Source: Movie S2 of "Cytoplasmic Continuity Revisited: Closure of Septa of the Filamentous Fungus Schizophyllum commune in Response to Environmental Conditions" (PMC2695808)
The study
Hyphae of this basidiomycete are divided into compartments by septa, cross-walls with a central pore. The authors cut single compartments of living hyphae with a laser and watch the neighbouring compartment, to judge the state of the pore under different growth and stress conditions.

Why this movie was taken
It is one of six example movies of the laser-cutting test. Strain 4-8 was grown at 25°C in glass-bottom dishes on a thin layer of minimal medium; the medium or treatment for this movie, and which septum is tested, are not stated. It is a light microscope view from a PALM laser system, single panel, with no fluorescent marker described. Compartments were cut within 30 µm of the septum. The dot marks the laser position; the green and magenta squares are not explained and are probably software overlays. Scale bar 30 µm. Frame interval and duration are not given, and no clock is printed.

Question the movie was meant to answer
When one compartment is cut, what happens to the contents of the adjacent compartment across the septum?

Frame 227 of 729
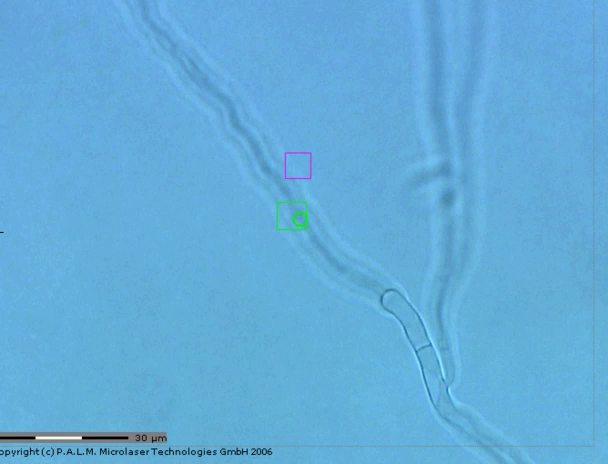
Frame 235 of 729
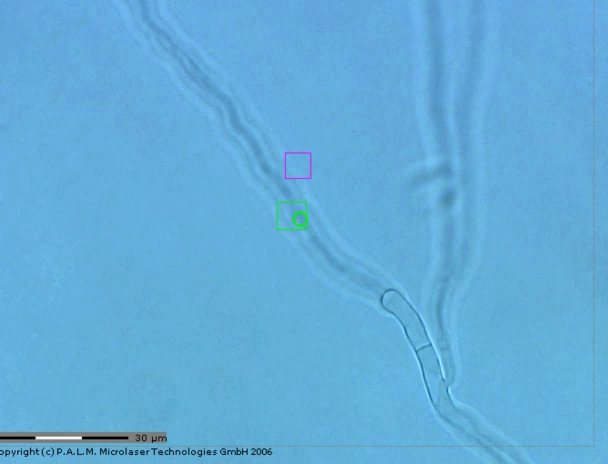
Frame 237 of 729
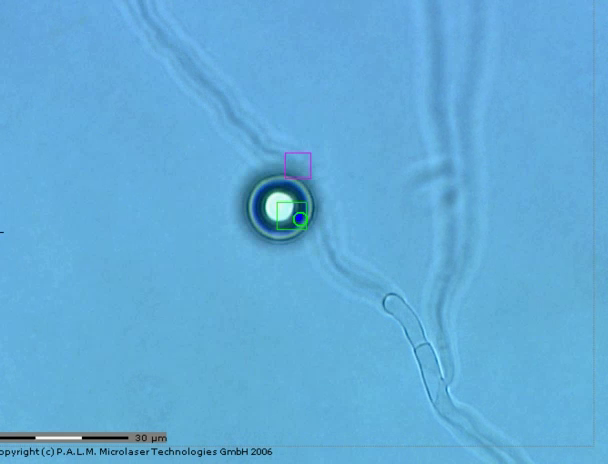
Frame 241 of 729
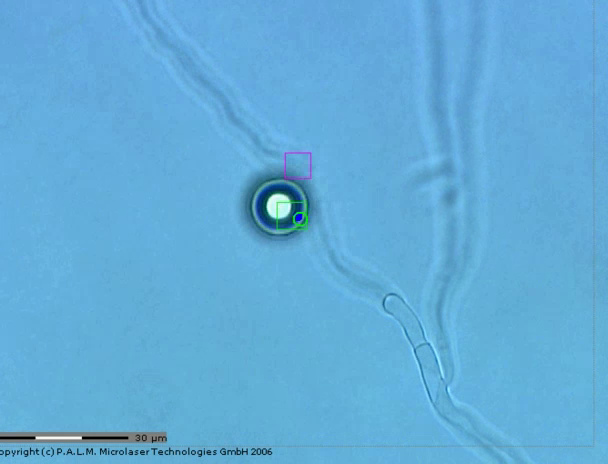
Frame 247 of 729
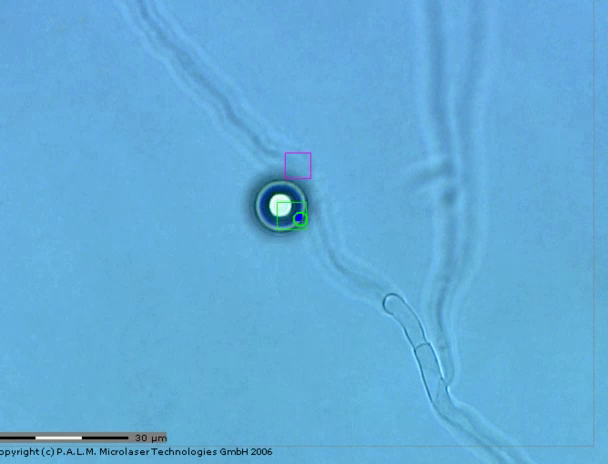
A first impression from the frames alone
The septum turns from flat to arched toward the wound in the same step that slims only the cut-side tube. Seen: the cross-wall is flat through frame 235. By 237 it bows about 0.6 µm toward the wound, the cut-side tube narrows from about 3.8 to 3.3 µm, and the far side stays about 3.7 µm wide. Inference: the pressure step lies at this septum and the neighbour keeps its turgor, so the pore was closed beforehand or sealed almost at once. The septum behaves as a flexible diaphragm that reports a pressure difference in unlabelled hyphae. This does not show when the pore closed.

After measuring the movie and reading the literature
Fungal cross-wall bulges toward a freshly cut neighbour
When one cell of a fungal thread was cut by laser, it became thinner at once and the cross-wall to its neighbour bowed further toward the wound, probably because the neighbour stayed pressurised, but a similar bow also appeared where the cross-wall was judged open and leaking.

The tests that would prove the mechanism could not be run: pressure was not measured, no neighbour was cut second, odd frames were not decoded, and no hypha has an independently known pore state. What follows is shape and its likely cause.

A hypha is an inflated tube. Cutting one compartment should deflate it, and if the neighbour stays inflated the cross-wall should be pushed toward the wound. In Movie S2, between kept frames 235 and 237, the cut-side tube narrows from 3.87 to 3.33 µm and stays narrow, while the far side stays near 3.6 µm. The step is abrupt, and earlier view changes left the width at 3.82-3.87 µm, so refocusing does not explain it. The bulb on the cut side moves toward the septum, so the cut segment shortens too.

The septum was not flat beforehand. It already bowed 0.2-0.28 µm, is 0.32 at frame 237, and reaches about 0.46-0.5 within a few kept frames. The arch therefore follows the slimming closely, but 'same step' is not established. The quoted 0.6 µm is nearer the shift of the whole septum. One of my fits showed no arch just after the cut; I judge it clipped, but bow size depends on method.

The best explanation is a pressure step at the septum with a neighbour that kept turgor, about 75% for this hypha. Rim contraction may contribute.

Across movies the arch grows after the cut in 3 of 3 that could be measured before and after (S2, S3, S4). One-sided slimming is clear in 2 of 4 (S2, S4); S3 is weak and S1 shows none. S1 is captioned closed, so only 1 of 2 closed septa shows the full pattern, and its septum was arched before the cut. S5, captioned major spilling, is arched with nearly equal widths, possibly after late sealing.

Nor does the pattern mark a closed pore. In S4, captioned open with minor spilling, the cut side falls from 1.99 to 1.29 µm, the far side stays, and the septum arches progressively, with a bright cone beside it. S3, same caption, arches to 0.42 µm. The reader's refuting condition is partly met: closure before the cut cannot be told from fast sealing.

The paper scores S2 closed from absence of spilling and mentions neither septum shape nor width; Figure 2 does not describe it. Width loss after cutting was used in Aspergillus to calculate lost volume. I found no open paper on the bow. This is a real, expected mechanical effect in a few hyphae.

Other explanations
1. Focus change or stage movement at firing makes the arch. Against: cut-side width stable through earlier view changes, far side unchanged, displacements differ along the hypha, persistence. For: one of three fits did not show the arch just after the cut, and the bow differs between pre-cut views (0.21 against 0.28). About 10% as the whole cause of the arch; it does not explain the slimming.
2. Recoil: the contracting cut wall squeezes the septum rim and buckles it without a pressure difference. For: rim and septum shift together, the cut side narrows 13%, and S5 is arched (0.23-0.42 µm) with cut and far widths close (1.99-2.04 against 2.10-2.20), so an arch can exist where a one-sided deflation is not visible. Against: the arch points toward the wound in 3 of 3 movies measured before and after. About 15% as main cause.
3. Pore open at the cut and sealed within the undecoded step. Not excluded, since S3 and S4 look alike; the authors saw no spilling in S2. About 20%; compatible with the turgor reading.
4. Bow present beforehand, from earlier pressure difference or growth. Shown to exist in S2 (0.2-0.28 µm) and S1, so part of the final arch is not caused by the cut.

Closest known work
Nearest: PMC2695808 (source, opened in full): same movie, septum scored closed from absence of spilling; septum shape and tube width not reported.
PMC5519613 (opened at passages): Aspergillus niger laser dissection; volume lost after cutting was calculated from reduced hyphal diameter or vacuole movement, and plugging is said to help regain turgor. Same: width as a measure of lost content. Different: no septum bow in the passages seen.
PMC7138781 (opened at passages): S. commune laser dissection and growth; no septum bulging in the passages returned.
PMC5656841 (opened at passages): Zymoseptoria, turgor-driven bleeding and Woronin body sealing; no septum curvature in the passages returned.
PMC10023807 (abstract only): septal plugging genes in A. oryzae.
From memory, untested: older microscopy describes septa bulging from turgid cells into dead ones; no open paper saying so was found.
Left as new: only a measurement of the bow and of one-sided slimming in a few S. commune hyphae.

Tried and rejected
First parabola fit jumped between wall and septum; centroid fit in a narrow window gave near-zero bow in S2 just after the cut, contrary to my reading, and I judged it clipped; replaced by path tracing in a wider window. The same centroid fit did show the increase in S3 (0.12-0.18 to 0.28) and S4 (-0.03 to 0.09, later 0.39). Frames 221-225 left out of the final averages (view/focus change; far-side width 3.12). S1 sagitta unstable after the cut (0.20 before; 0.08, then 0.21 after), no increase shown. S3 widths weak: cut 2.82 to 2.69-2.79, far 2.66-3.01 across all windows. S4 cut side re-widens from 1.29 to 1.77 µm, not explained; late S4 far width (SD 0.27) unreliable. S5 pre-cut frames out of focus. S6 viewed, not measured. A registration run failed and was rerun.

